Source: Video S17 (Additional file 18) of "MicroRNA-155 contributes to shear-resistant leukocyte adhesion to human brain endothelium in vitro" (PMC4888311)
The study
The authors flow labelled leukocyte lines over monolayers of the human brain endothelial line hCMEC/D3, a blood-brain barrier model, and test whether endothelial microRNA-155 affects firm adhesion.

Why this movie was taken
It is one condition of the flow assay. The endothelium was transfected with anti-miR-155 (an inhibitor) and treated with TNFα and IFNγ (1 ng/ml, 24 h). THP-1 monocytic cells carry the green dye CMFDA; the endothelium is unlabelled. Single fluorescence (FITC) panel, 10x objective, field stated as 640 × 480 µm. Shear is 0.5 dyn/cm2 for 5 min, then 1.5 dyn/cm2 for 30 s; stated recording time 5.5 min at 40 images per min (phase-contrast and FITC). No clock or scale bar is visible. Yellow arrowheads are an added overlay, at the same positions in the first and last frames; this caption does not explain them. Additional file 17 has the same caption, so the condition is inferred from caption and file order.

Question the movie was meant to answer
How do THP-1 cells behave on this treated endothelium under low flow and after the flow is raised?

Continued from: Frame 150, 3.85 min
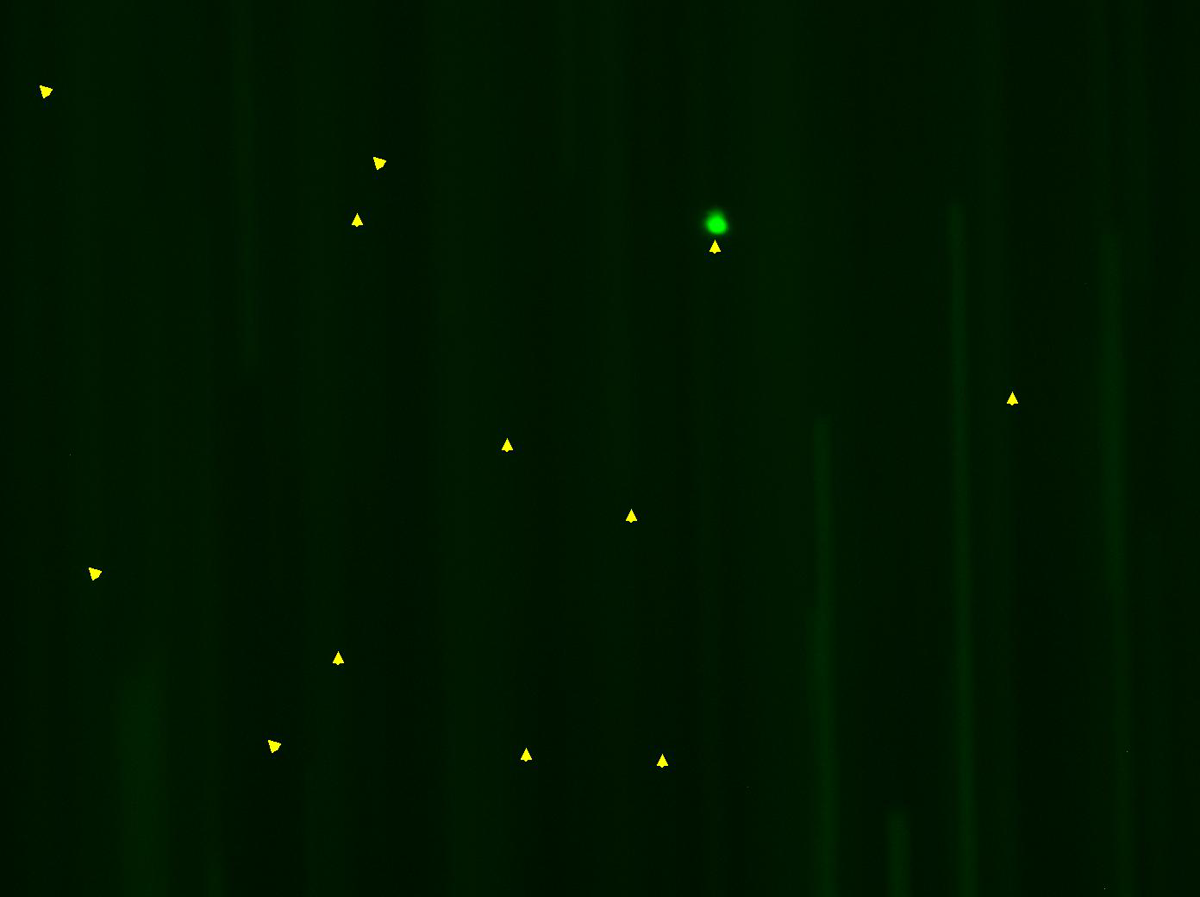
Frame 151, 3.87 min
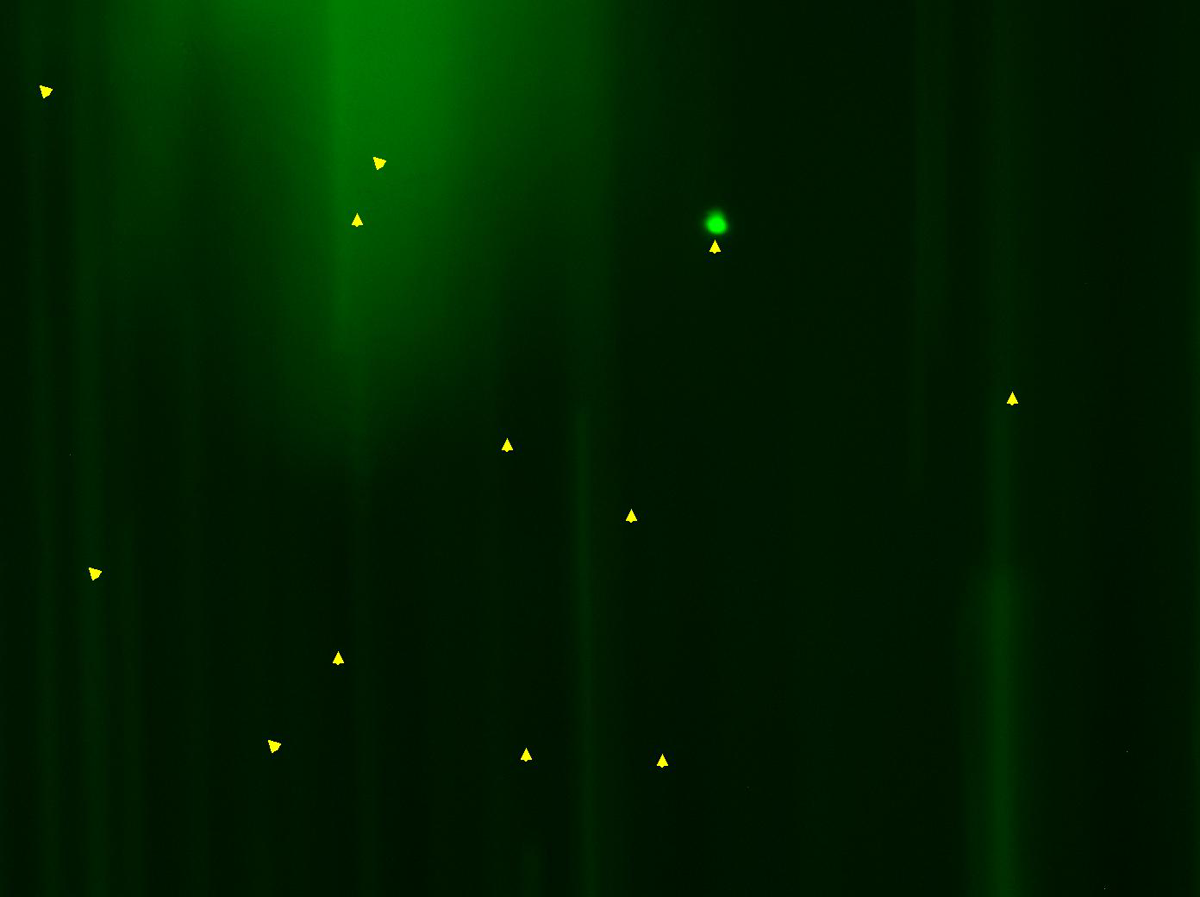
A clump of many THP-1 cells is probably passing high above the endothelium, and it is not adhering. Within about 1.5 s, a CMFDA glow roughly 200 µm wide and 250 µm long appears at one edge of the field. It is far broader and brighter than any earlier single-cell streak, and its blurred outline puts the source well above the focal plane. A concentrated pocket of suspension or fluorescent debris could look similar. THP-1 cells grow in suspension and can clump, which would deliver cells unevenly and leave most of them unable to touch the wall. No compact cell shows within the glow, including beside the two arrowheads it covers.

The arrested THP-1 cell stays in place and round, having now held for about 17 s. Its bonds are therefore withstanding the flow, presumably still 0.5 dyn/cm2 by the stated protocol, but the higher-shear test is still to come. No second capture is visible.

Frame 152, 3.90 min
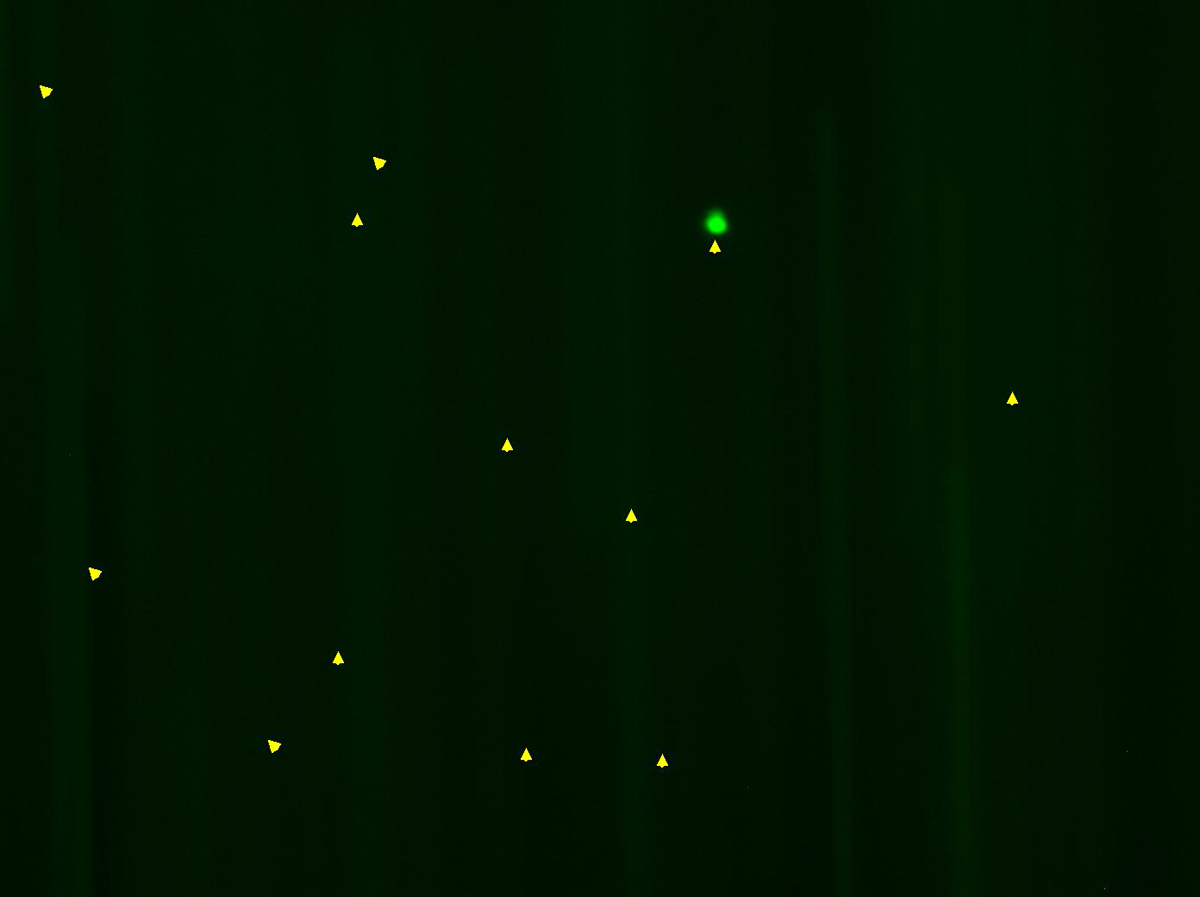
The suspected THP-1 clump has been carried away without leaving a cell on the endothelium. Its broad CMFDA glow is gone within about 1.5 s, and no compact cell remains where it passed, including beside the two arrowheads it covered. Clearing roughly 250 µm of field that quickly means at least about 170 µm/s whichever way it left, so the source was moving with the fluid and not held by adhesion. This supports passage overhead, but cannot tell a clump from a dense pocket of suspension or debris. That brief surge of material therefore probably added little wall contact, and its failure to stick says little about anti-miR-155.

The single arrested THP-1 cell has not moved measurably in that interval and is still round, now about 18 s after it was first seen, so its bonds also held while the dense material passed. Only faint, broad streaks of other cells remain, so supply continues, mostly out of reach of endothelial ligands.

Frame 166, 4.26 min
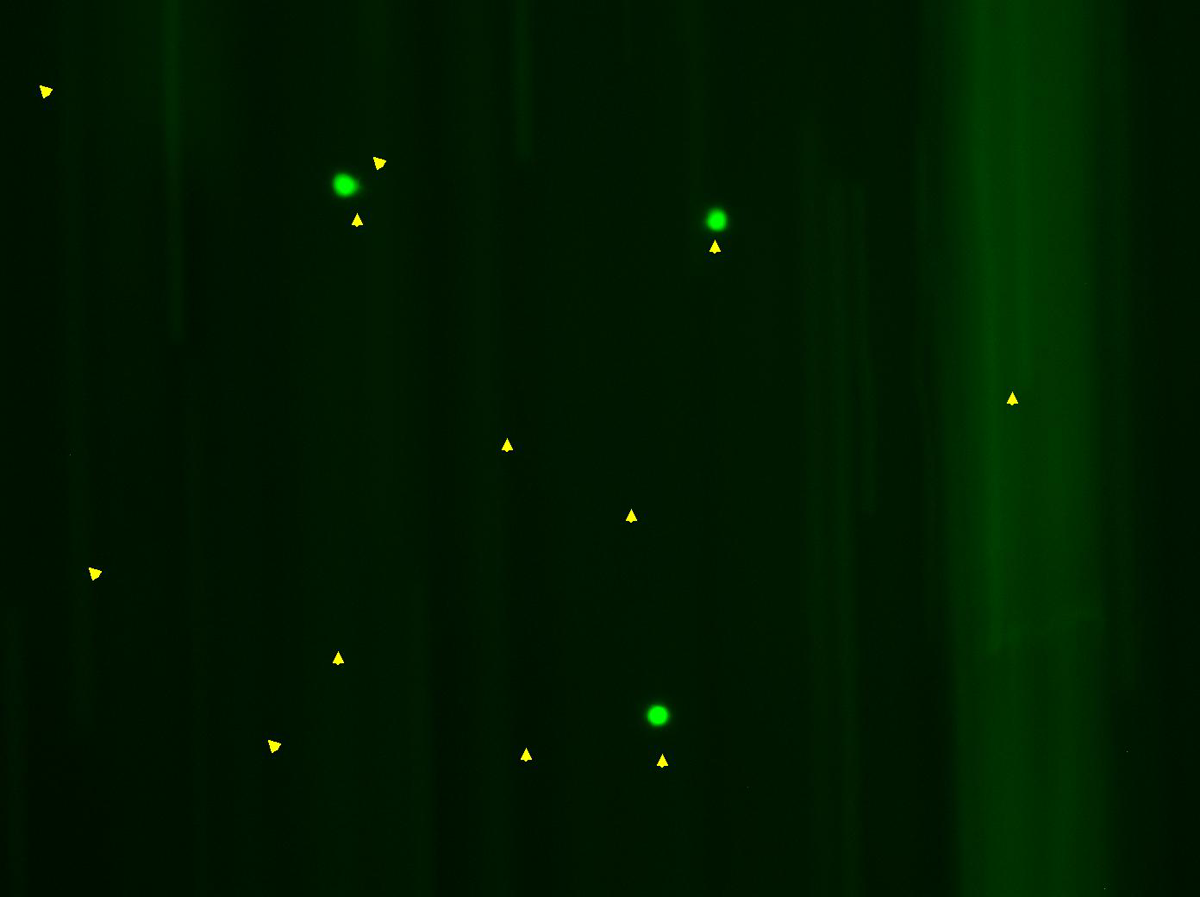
The anti-miR-155-treated endothelium is capturing THP-1 cells more often now: two more have become held since 4.13 min. By 4.21 min one ends a narrow CMFDA track of about 85 µm in a bright knot. It then moves only about 7 µm farther by 4.23 min and almost nothing by 4.26 min, so the track records its arrival: a fast-drifting cell braked within one exposure, then stopped within about 3 s. Such a short stop suggests bonds formed quickly, with little prolonged rolling. In other work VLA-4 is the main integrin for rapid THP-1 adhesion to VCAM-1 with chemokine, binding within about 0.1 s through long membrane tethers held by several bonds [PMC3656870].

The other cell slips farther. It is slightly smeared at 4.21 min and shifts about 18 µm, mostly downstream, by 4.23 min (about 12 µm/s), then only about 1 µm by 4.26 min. It was slowed to a rolling-like pace, or hopped between bonds, and is now nearly stopped, though firm arrest needs a longer hold.

The first arrested cell has been held for about 40 s. A broad glow from unbound material overhead leaves no cell behind. Better wall delivery could explain the new captures, so the inhibitor's effect still needs a control comparison.

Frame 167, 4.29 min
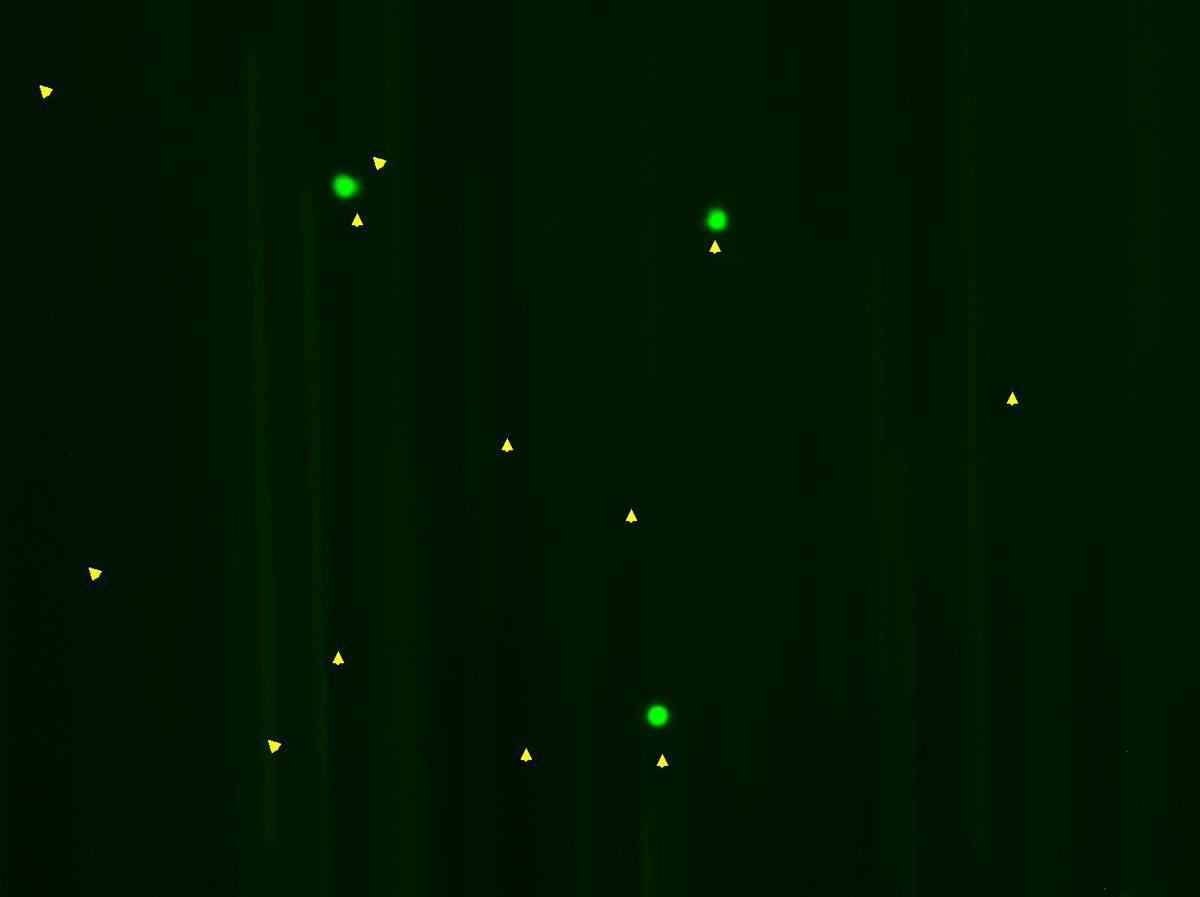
All three THP-1 cells hold on the anti-miR-155-treated endothelium, including the one that had slipped about 18 µm on arrival. Each shifts by less than about 1 µm in roughly 1.5 s. The slipping cell has slowed in steps, from about 12 µm/s to under 1 µm/s within about 3 s and then to about 0.3 µm/s, as expected if successive integrin bonds share the load while VLA-4 or LFA-1 shifts to a high-affinity state. So short a hold could still be a pause.

One held cell bulges slightly to one side, across the flow rather than along it. This could be uneven contact or cell shape, and is not clear spreading.

The broad overhead glow has cleared and left no cell beside the arrowhead it covered, so that material was still being carried by the fluid. Faint CMFDA streaks show cells still passing, with no new capture. Resistance to 1.5 dyn/cm2 presumably remains untested.

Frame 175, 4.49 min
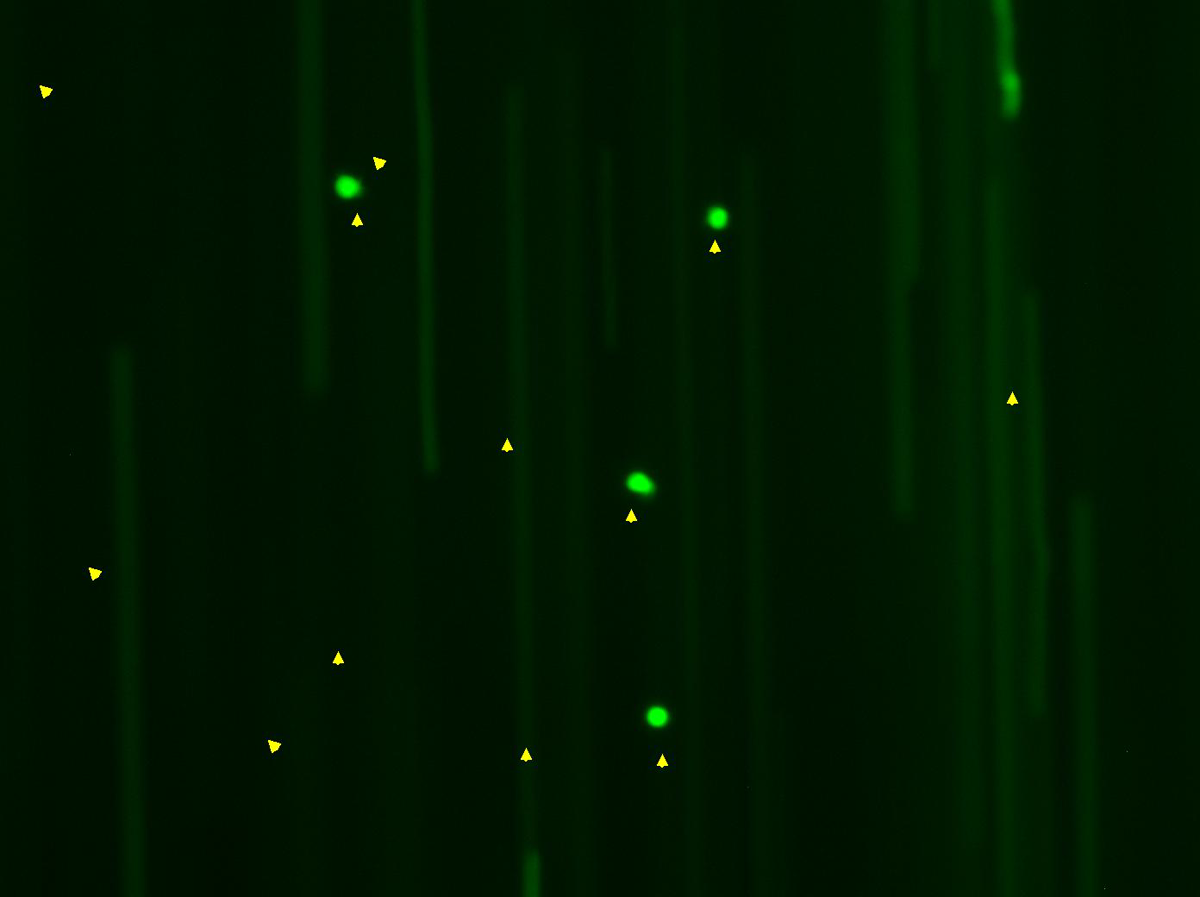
The anti-miR-155-treated endothelium has captured a fourth THP-1 cell, and the three earlier ones remain held. The newcomer is first seen at 4.34 min as a short smear ending in a bright knot, so it was braking as that exposure closed. It slides about 12 µm, mostly downstream, by 4.36 min, then about 3 µm by 4.39 min, and stays put for about 6 s. That stepwise slowing fits first bonds taking up load while more integrins engage, with at most a few seconds of rolling-like movement. It has been oblong since it stopped, so this is more likely its natural shape, or a tight pair, than spreading after arrest.

The cell that slipped 18 µm on arrival has now held for about 15 s, which favours arrest over a pause. The first arrested cell has been held for about 54 s.

At 4.49 min another cell's bright track ends in an elongated knot, suggesting abrupt braking near the wall, but it is not yet shown to be held. Rising capture fits improving wall delivery, with other cells still streaking past. These bonds have presumably met only 0.5 dyn/cm2.

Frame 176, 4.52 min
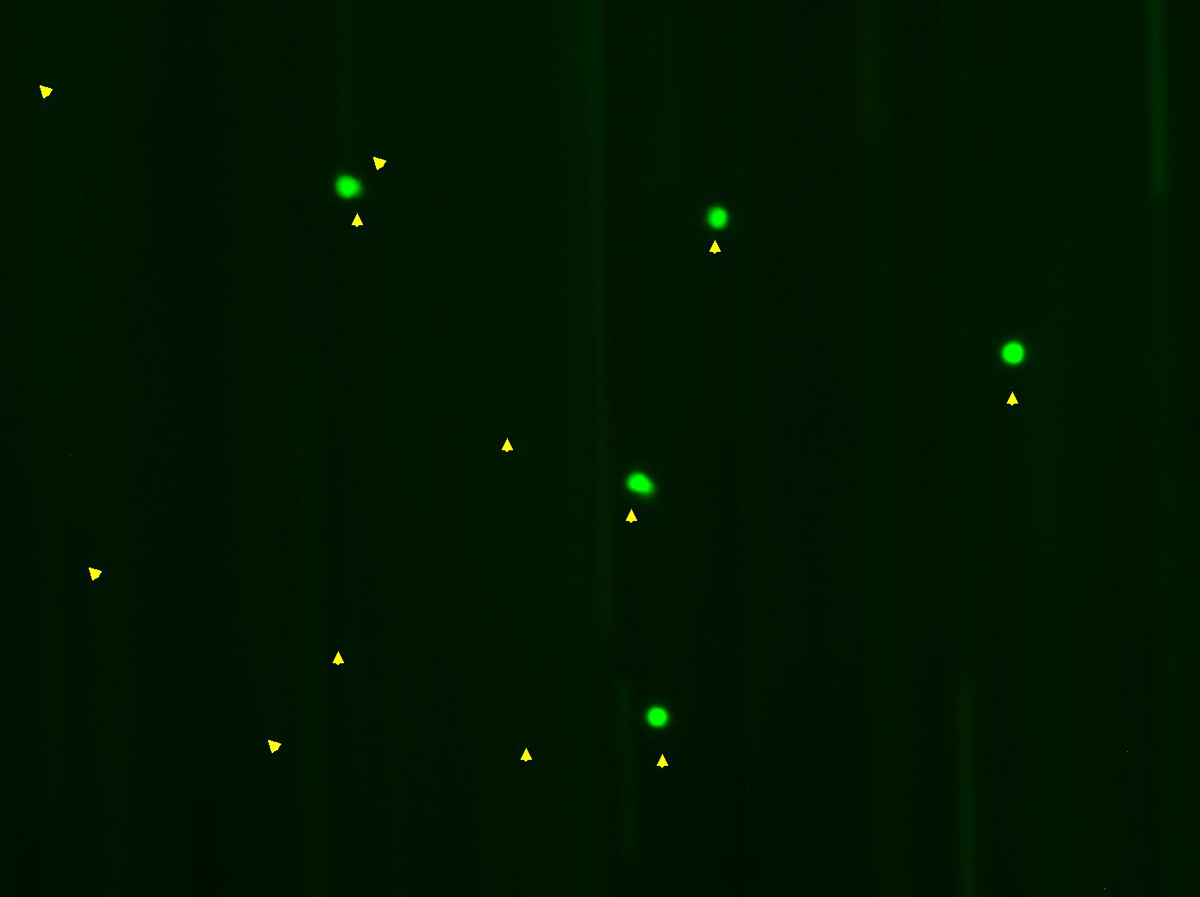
A fifth THP-1 cell now appears on the anti-miR-155-treated endothelium, probably the one whose track ended in a knot at 4.49 min. That knot was a brake or brief tether and not an arrest, because nothing remains there. A compact, CMFDA-bright cell now sits about 140 µm downstream in nearly the same lane, beside an arrowhead. If it is the same cell, it averaged roughly 80–90 µm/s, too fast for steady rolling, so it probably broke its first bonds, drifted close to the wall and was caught again. A different cell arriving unseen is also possible.

The cell is sharp and round with no tail, so it barely moved during this exposure, but a single frame cannot establish firm arrest.

The other four cells have not shifted measurably, the first now after about 56 s. Passing streaks are fainter, which fits irregular supply overhead and says nothing about the inhibitor.

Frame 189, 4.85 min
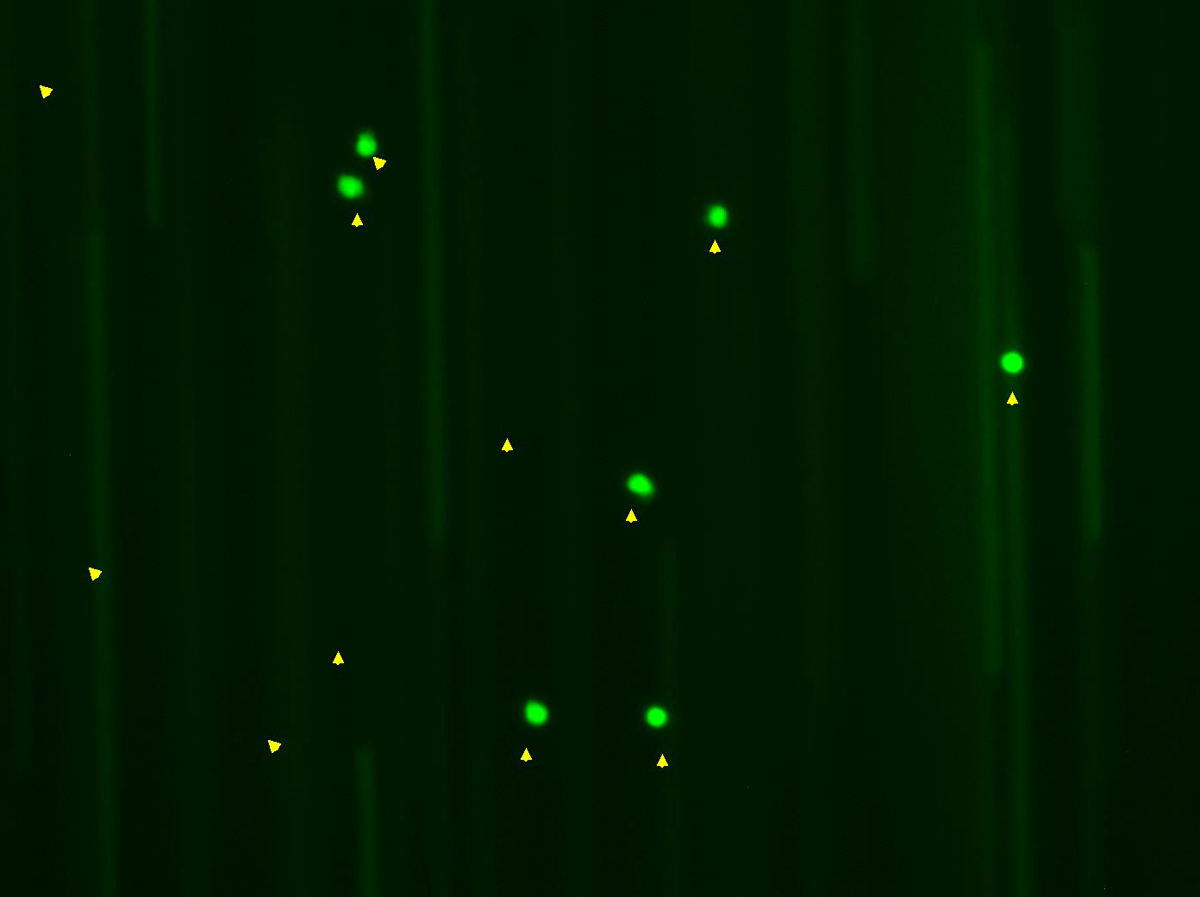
The anti-miR-155-treated endothelium is still recruiting THP-1 cells, with one more now held and another just braked. The fifth cell slips about 4–5 µm downstream, mostly by 4.57 min, then stays put for over 10 s, so its tether has become arrest, probably as more integrin bonds share the load. The sixth appears by 4.57 min and holds for about 17 s, roughly 20 µm upstream of a cell already held. That closeness could reflect a ligand-rich patch, flow disturbed by its neighbour or contact between the leukocytes, but one pair may be chance.

The seventh ends a 140 µm CMFDA track in a compact knot at 4.80 min. A cell in its lane, probably the same one, lies about 26 µm downstream at 4.83 min and 10 µm farther at 4.85 min, so it is slowing from about 17 to 7 µm/s. This fits a braking slide rather than steady rolling, and firm arrest is not yet shown.

The first cell has been held for about 75 s and has crept about 5 µm in that time, mostly upstream. Drag cannot push it that way and its neighbours do not share the movement, so it is probably crawling or reshaping on its contacts. Passing tracks show no clear acceleration, so the higher-shear test has probably not begun.

